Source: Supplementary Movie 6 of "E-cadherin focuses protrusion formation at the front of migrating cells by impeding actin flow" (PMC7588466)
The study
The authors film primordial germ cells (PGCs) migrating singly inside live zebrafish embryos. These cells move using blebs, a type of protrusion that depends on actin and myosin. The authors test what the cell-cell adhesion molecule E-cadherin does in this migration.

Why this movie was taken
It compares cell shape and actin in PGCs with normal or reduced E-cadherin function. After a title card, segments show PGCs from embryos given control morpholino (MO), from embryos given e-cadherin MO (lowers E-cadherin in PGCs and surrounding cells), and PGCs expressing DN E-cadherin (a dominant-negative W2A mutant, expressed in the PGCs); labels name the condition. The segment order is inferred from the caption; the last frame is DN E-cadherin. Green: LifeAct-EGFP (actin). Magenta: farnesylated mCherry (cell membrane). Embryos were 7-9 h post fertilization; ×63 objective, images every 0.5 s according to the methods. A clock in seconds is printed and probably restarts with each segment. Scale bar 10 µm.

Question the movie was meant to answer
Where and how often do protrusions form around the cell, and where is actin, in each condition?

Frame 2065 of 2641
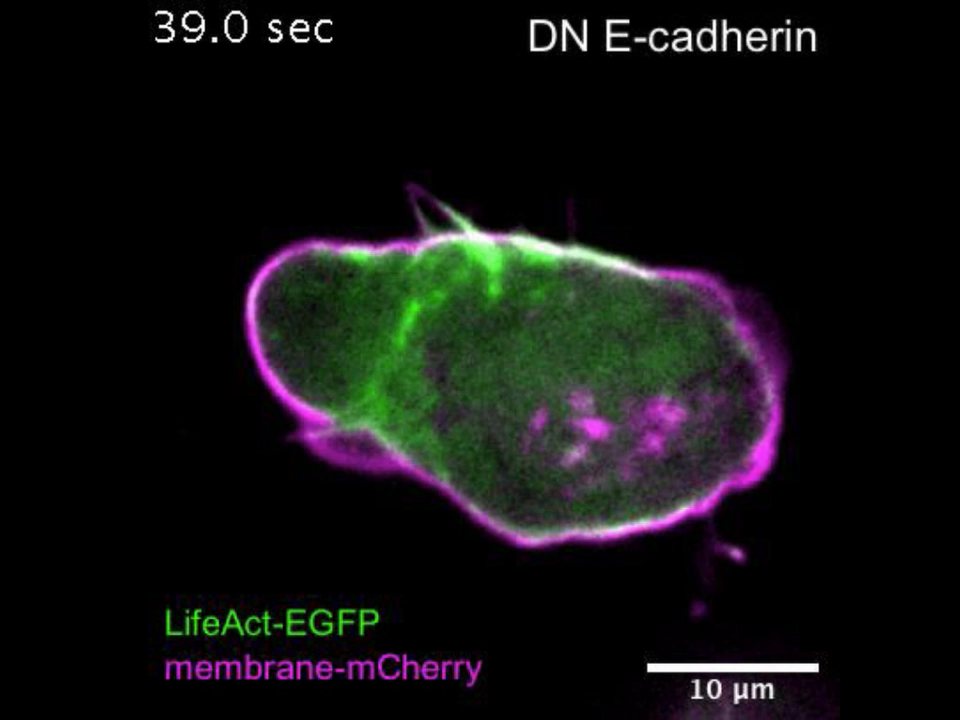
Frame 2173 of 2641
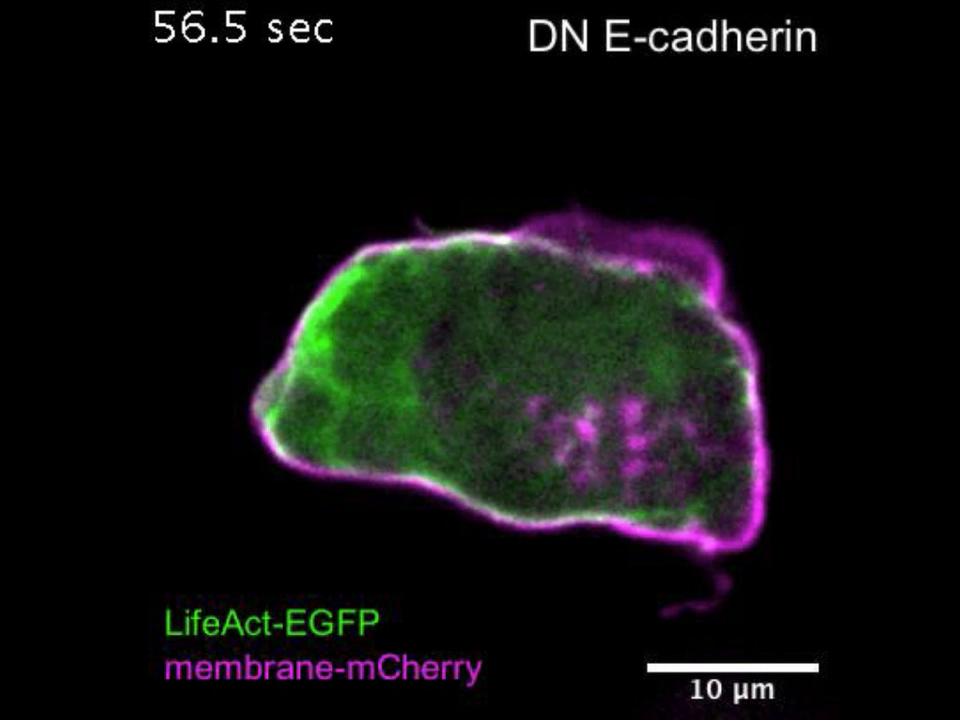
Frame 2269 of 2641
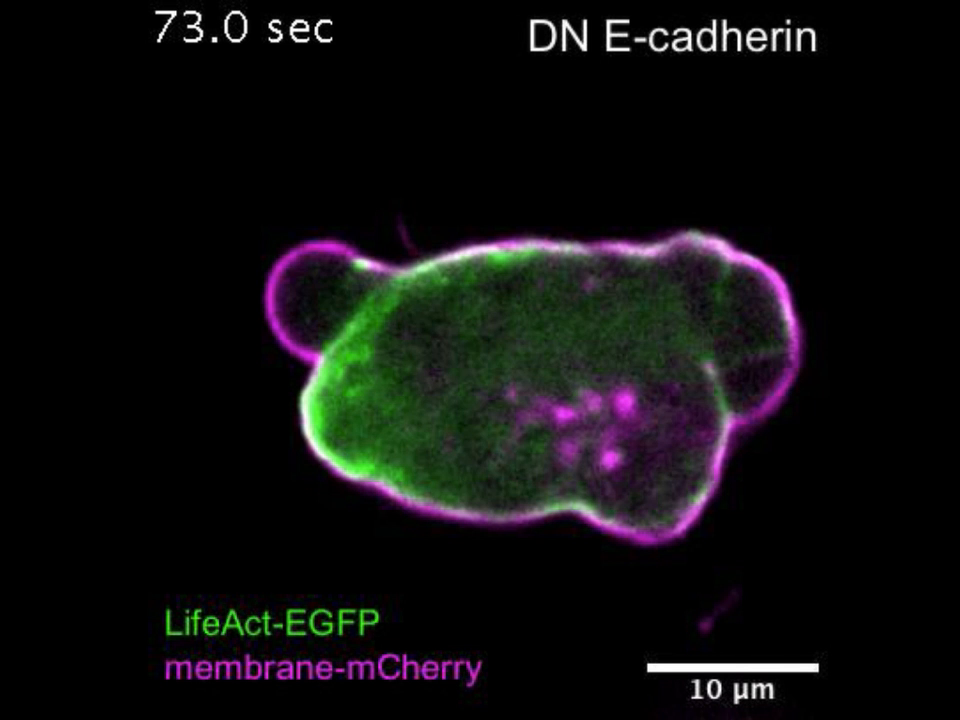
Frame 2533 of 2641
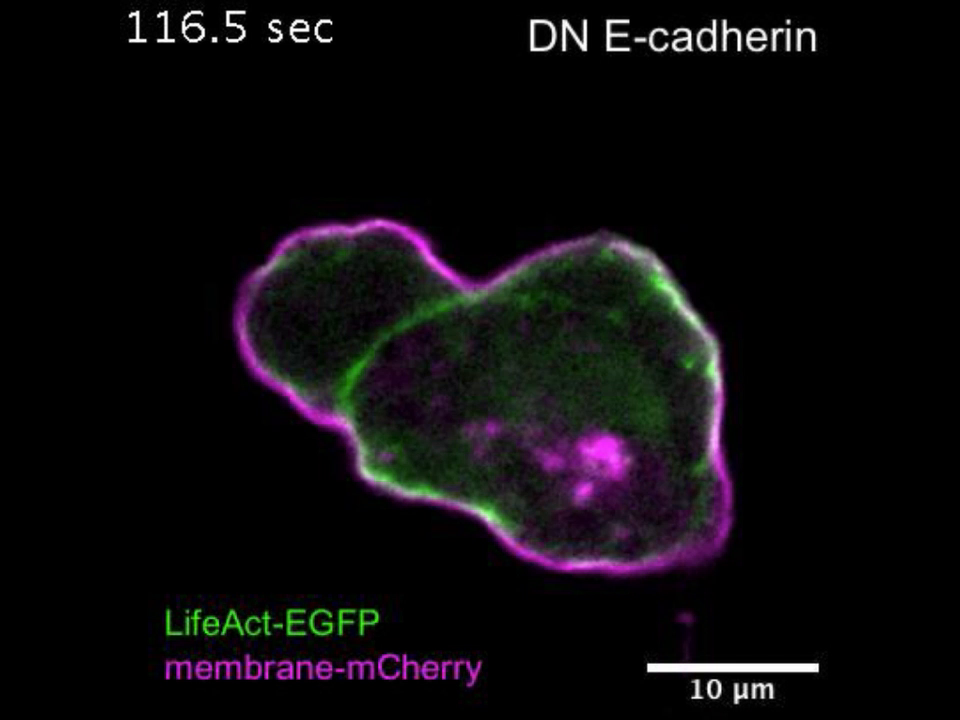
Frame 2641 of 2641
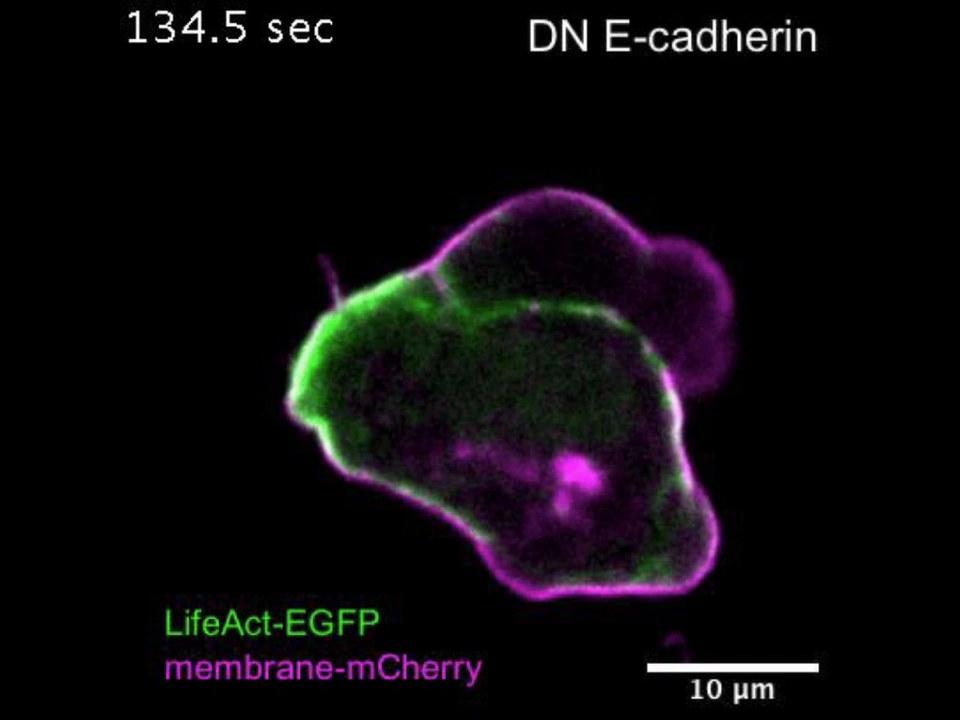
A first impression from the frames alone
Blebbing alternates between opposite sides like a see-saw, with roughly 30-35 s per cycle. Seen: a flank/rear bleb at about 56-73 s, a pole-wide bleb by about 84 s, a flank bleb at about 97-102 s, a new bleb at the pole by 109.5 s, and a flank bleb by 129-134.5 s. LifeAct is dense at the original pole when the other side is inflated (59 s, 134.5 s). The notes describe local hand-offs between neighbouring blebs; this is a whole-cell alternation. Established: pressure-coupled polar cortices can oscillate in shape, for example in dividing cells with disturbed polar blebbing. Inference: without a fixed weak site, two contractile cortices may take turns yielding, so 'randomised' blebbing could be partly a spatial oscillator. Only about two to three cycles are visible, and bleb lifetimes overlap.

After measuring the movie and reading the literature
Opposite-side blebbing is real; a rhythm is unproven
For about 80 seconds, one germ cell with weakened E-cadherin swelled first on one side and then on another; this probably reflects contents shifting within a cell of nearly fixed volume, and the film is too short to show a rhythm.

Missing tests first. The oscillator claim needs several DN cells filmed for many cycles, a myosin readout and a perturbation. None can be run here: there is one DN cell for 134 s, and the only other raw DN sequence (Movie 1) lasts 24.5 s. Two tests that could be run, full-record rhythm (p=0.16-0.22) and order of sites (p=0.50), came out against it.

What is seen is real. In this cell, blebs begin at the flank at 52 s, pole 68 s, flank 84.5 s, pole 99 s and flank 122 s. Actin scars at their bases show true blebs rather than drift. Pole and flank areas change in opposite directions, r=-0.80 from 50 s, almost without delay, and this survives correction for choosing the sites afterwards (p=0.008).

But of 9 blebs in the record, the first three all form at the pole, one at the lower rear at 91 s interrupts the later order, and the last starts beside the pole bleb rather than opposite it. Sides switch at 5 of 8 steps. Pole actin follows the pole's own bleb cycle (-0.83), hardly the flank's (0.09), although flank actin does rise with pole area over the full record (+0.56, untested).

The likelier account is hydraulic: when one part fills, others empty. Bleb-like models without shared retraction fail to give the antiphase; models with it come close. An anticorrelated arc pair is found in 3 of 4 cells searched, including a control and an apolar cell. This was already published for the same cell type (PMC6391022). The mechanism is inferred here; pressure and volume were not measured.

Some results go against my reading. The antiphase lies at the edge of the shared-area model (p=0.053), and the best 85 s window is more regular than any null predicts on average (p=0.008-0.019). The flank also leads the pole by a significant 14 s (p=0.008). In the control cell the pole is only weakly opposed to the rest (-0.24) and moves with total in-plane area (+0.86), so conservation in one plane is not general.

The source paper plots where successive blebs form, with this cell in Fig. 3c and angles in Fig. 3f and Supplementary Fig. 8, but not when. Its many small angles in DN cells argue against regular opposite-side alternation.

What remains is one 80 s spell of turn-taking in one cell. I give 7% to its being a real property.

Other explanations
1. Two-site spatial oscillator (about 7%). For: 4 gaps of 14-23 s; best-window p=0.008-0.019; +0.71 correlation at a 14 s lag. Against: full-record rhythm p=0.16-0.22, run order p=0.20-0.50, three pole blebs in a row, two rear-side blebs in a row, drifting sites, no 33 s period in Movie 5.
2. Refractory patch: freshly re-formed cortex resists the next bleb, which goes elsewhere (about 20%, can coexist with coupling). For: pole LifeAct rises as its bleb shrinks (-0.83); e-cadherin MO shows the same (-0.92). Against: pole blebs only 6 s apart at 28.7 and 34.5 s, though at shifted angles (167 and 200 deg).
3. Loss or switching of front without rhythm (about 15%, can coexist). For: scattered bleb angles after E-cadherin loss in the paper. Not separable in 80 s of one cell.
4. Drift, focus or splice (under 3%). Against: no cut, actin scars.

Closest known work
Nearest opened: PMC6391022 (passages). Zebrafish PGCs; volume unchanged during blebbing; the back or more distant domains retract as a bleb fills, also in tumbling cells blebbing in all directions. Same cell type and coupling. Left as new: only the timing of ~2.5 alternating cycles in one DN E-cadherin cell, not established as more than chance.
PMC7588466 (source, opened): scattered angles and more blebs after E-cadherin loss; no timing analysis.
PMC9337749 (review, passages opened): volume conservation with back retraction; re-formed cortex drives retraction or a consecutive bleb. It cites Paluch 2005 (cortical breakage triggers shape oscillations), which I did not open.
PMC3310873, PMC2920832, PMC3305346 (abstracts only): alternating left-right pseudopods, or curvature waves on alternating sides, in Dictyostelium; not blebs at opposite poles.

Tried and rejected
The first area-conserving null was forced to r=-1 and none of its numbers is used; a check replaced it. First segmentation returned nothing and was redone. DN-specific antiphase: rejected, since 2 of 3 other cells also show it by arc search. e-cadherin MO is mixed: pre-chosen sites r=-0.46, p=0.026, but arc search p=0.13 and run order p=0.51. Control MO pole autocorrelation peaks weakly near 42 s (0.03-0.18); not tested against a null.

